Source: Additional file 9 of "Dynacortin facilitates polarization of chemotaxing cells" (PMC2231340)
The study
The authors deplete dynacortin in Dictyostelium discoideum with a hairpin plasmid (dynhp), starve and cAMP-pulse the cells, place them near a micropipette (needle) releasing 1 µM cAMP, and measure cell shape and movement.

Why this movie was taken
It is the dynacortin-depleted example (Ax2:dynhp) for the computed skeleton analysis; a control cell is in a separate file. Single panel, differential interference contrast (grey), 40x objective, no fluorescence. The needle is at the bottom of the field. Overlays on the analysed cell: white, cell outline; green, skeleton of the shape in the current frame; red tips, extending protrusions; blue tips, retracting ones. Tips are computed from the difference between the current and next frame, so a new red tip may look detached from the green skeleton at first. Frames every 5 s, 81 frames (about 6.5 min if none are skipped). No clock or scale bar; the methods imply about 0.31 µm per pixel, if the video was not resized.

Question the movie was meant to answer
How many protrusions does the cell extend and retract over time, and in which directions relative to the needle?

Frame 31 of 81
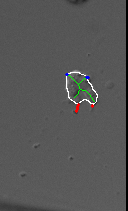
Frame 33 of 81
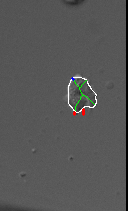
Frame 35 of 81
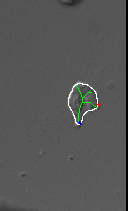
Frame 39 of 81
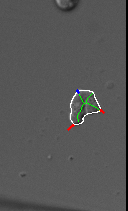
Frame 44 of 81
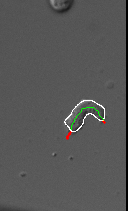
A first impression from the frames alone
The amoeba appears to pick up or engulf a substrate particle: the particle is fixed until the cell covers it and is absent once the cell has left. Seen: the dark, elongated particle stays at the same place in every displayed frame from 1 to 31. The stub-side pseudopod sends a narrow process to it (frames 28-31), and by frame 33 the cell body lies over it. Once the trailing flank has cleared that place (about frame 46 onward, clearly by 48-60), the close-ups show bare substrate there. A fainter spot beside it and a round out-of-focus object nearby persist, so a field shift or focus change is a poor explanation. The notes treated this particle only as a tracing artefact. Known: Dictyostelium is a professional phagocyte, and the cup uses the same actin machinery as pseudopods. Inference: a starved, chemotaxing cell may have engulfed the particle or carried it off on its surface. Some of the 'extensions' counted at this site would then be particle capture rather than gradient-directed pseudopods. Detachment beneath the cell followed by drift is the main alternative.

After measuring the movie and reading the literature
Crawling amoeba clears two particles it touches
In one movie, one dynacortin-depleted Dictyostelium cell crawling towards cAMP touched two stationary specks and both were gone afterwards; it probably carried them off or swallowed them, but the movie cannot say which, and loosening followed by drift is not excluded.

First, what could not be shown: the specks were never seen on or inside the analysed cell, no overlay-free copy exists in the movies opened, and no control loss rate could be measured. So removal is well supported, but engulfment is not demonstrated.

A starved, dynacortin-depleted Dictyostelium cell crawls towards a cAMP needle across glass carrying a few specks. The first reader noticed that a rod in its path was present before the cell arrived and missing afterwards. That is correct: the rod matches its template at 0.86-1.09 through frame 31 and at about zero later. A second speck, a dot not in the note, stays fixed for 63 frames. A side spur lies against it in frames 64-66 and it is gone from its place as the spur shortens. Thus 2 of 2 compact particles touched by this one cell were lost, and the 1 untouched stayed at 0.99. Faint landmarks remained at 0.89-0.94, so focus or field shift is not the cause.

What became of the specks is inferred. After the rod was covered no new drifting speck appeared. Beside the dot's place, however, an object appears at frame 68 and is gone at frame 69; it may be the dot, loosened. In file 6 of the same strain, 1 refractile particle is touched, moves off with a cell and is left about 43 µm away, but it is hidden for a time and two cells meet, so one carrier is not proven. The control in file 8 shows no pick-up, but also no covered particle; three movies were untestable.

I therefore favour removal by the cell (about 0.82), adhesion slightly over uptake, with loosening and drift the main rival. A role for dynacortin is untested. Active reaching is not supported: at frame 30 the protrusion stops short of the rod. Of 161 tip bars in the movie, 7 end within 2 px of a particle, 5 of them while the drawn outline was at least 7.8 px away. Tracer merging, thin real processes or contact could each explain this; no chance-level or angle test was made.

The passages I read of the paper do not mention it, though Figure 3D shows the rod at 10 and 95 s and not at 260 s. Pick-up of particles by chemotaxing Dictyostelium is published, with 24 of 44 collisions attaching, and starved cells still ingest yeast. What is left as new is only the cell background, in two events. It is an ordinary behaviour, useful as a caution for automatic outlines; beads with a pH-sensitive dye in both strains would separate carriage from uptake.

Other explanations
1. Loosened by the cell, then drifted or went out of focus unseen: about 0.15. For: specks drift freely in this field; object near P2 at frame 68. Against: needed in 2 of 2 cases; no extra speck in frames 28-43.
2. Imaging or overlay artefact: about 0.01. Against: landmarks at 0.89-0.99.
3. Detachment unrelated to the cell: about 0.02. Against: fixed for 31 and 63 frames, lost at contact.
4. Active reaching, so that tips are capture and not chemotaxis: not supported; not testable here. 7 of 161 bars end within 2 px of a particle. This fits three things equally: the tracer merging particle and cell, thin real processes that the outline drops, or true contact (frames 64-65). There was no chance-level or angle test, so false tips are possible, not shown.

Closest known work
Nearest: PMC6364505 (opened): Dictyostelium, including starved cells in cAMP gradients, pick up microparticles by unspecific adhesion; 24 of 44 collisions attached (55%); cargo sometimes lost. Same: chemotaxing cell, contact, removal. Differs: added cargo (4.5 µm beads and larger) versus incidental specks of about 1.4 µm, and wild-type-like cells versus dynacortin depletion. New here: only the cell background, 2 events, with no control rate.
PMC10056890 (opened): cites about 50% lower phagocytosis after 6 h starvation; own data show modestly lower net yeast uptake, percentage of cells not lower. Differs: flow cytometry.
PMC5476428 (opened in part): chemotaxis to bacteria and phagocytosis; passages read are on growth-phase cells.
PMC5969738 (not opened; abstract only): receptor for bacterial phagocytosis.

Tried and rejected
Overlay-free copy in files 6 and 7: best correlations 0.44 and 0.37, none. Moving inclusion: hidden. Blob detection of released specks: swamped by cell-edge texture, so contrast-stretched frames were judged by eye. Particle survival in files 4-7: specks fade everywhere by about frame 30, so unusable. Field or focus shift: rejected. Bar count: 7 of 161 near particles, no null model. Single carrier in file 6: not proven.

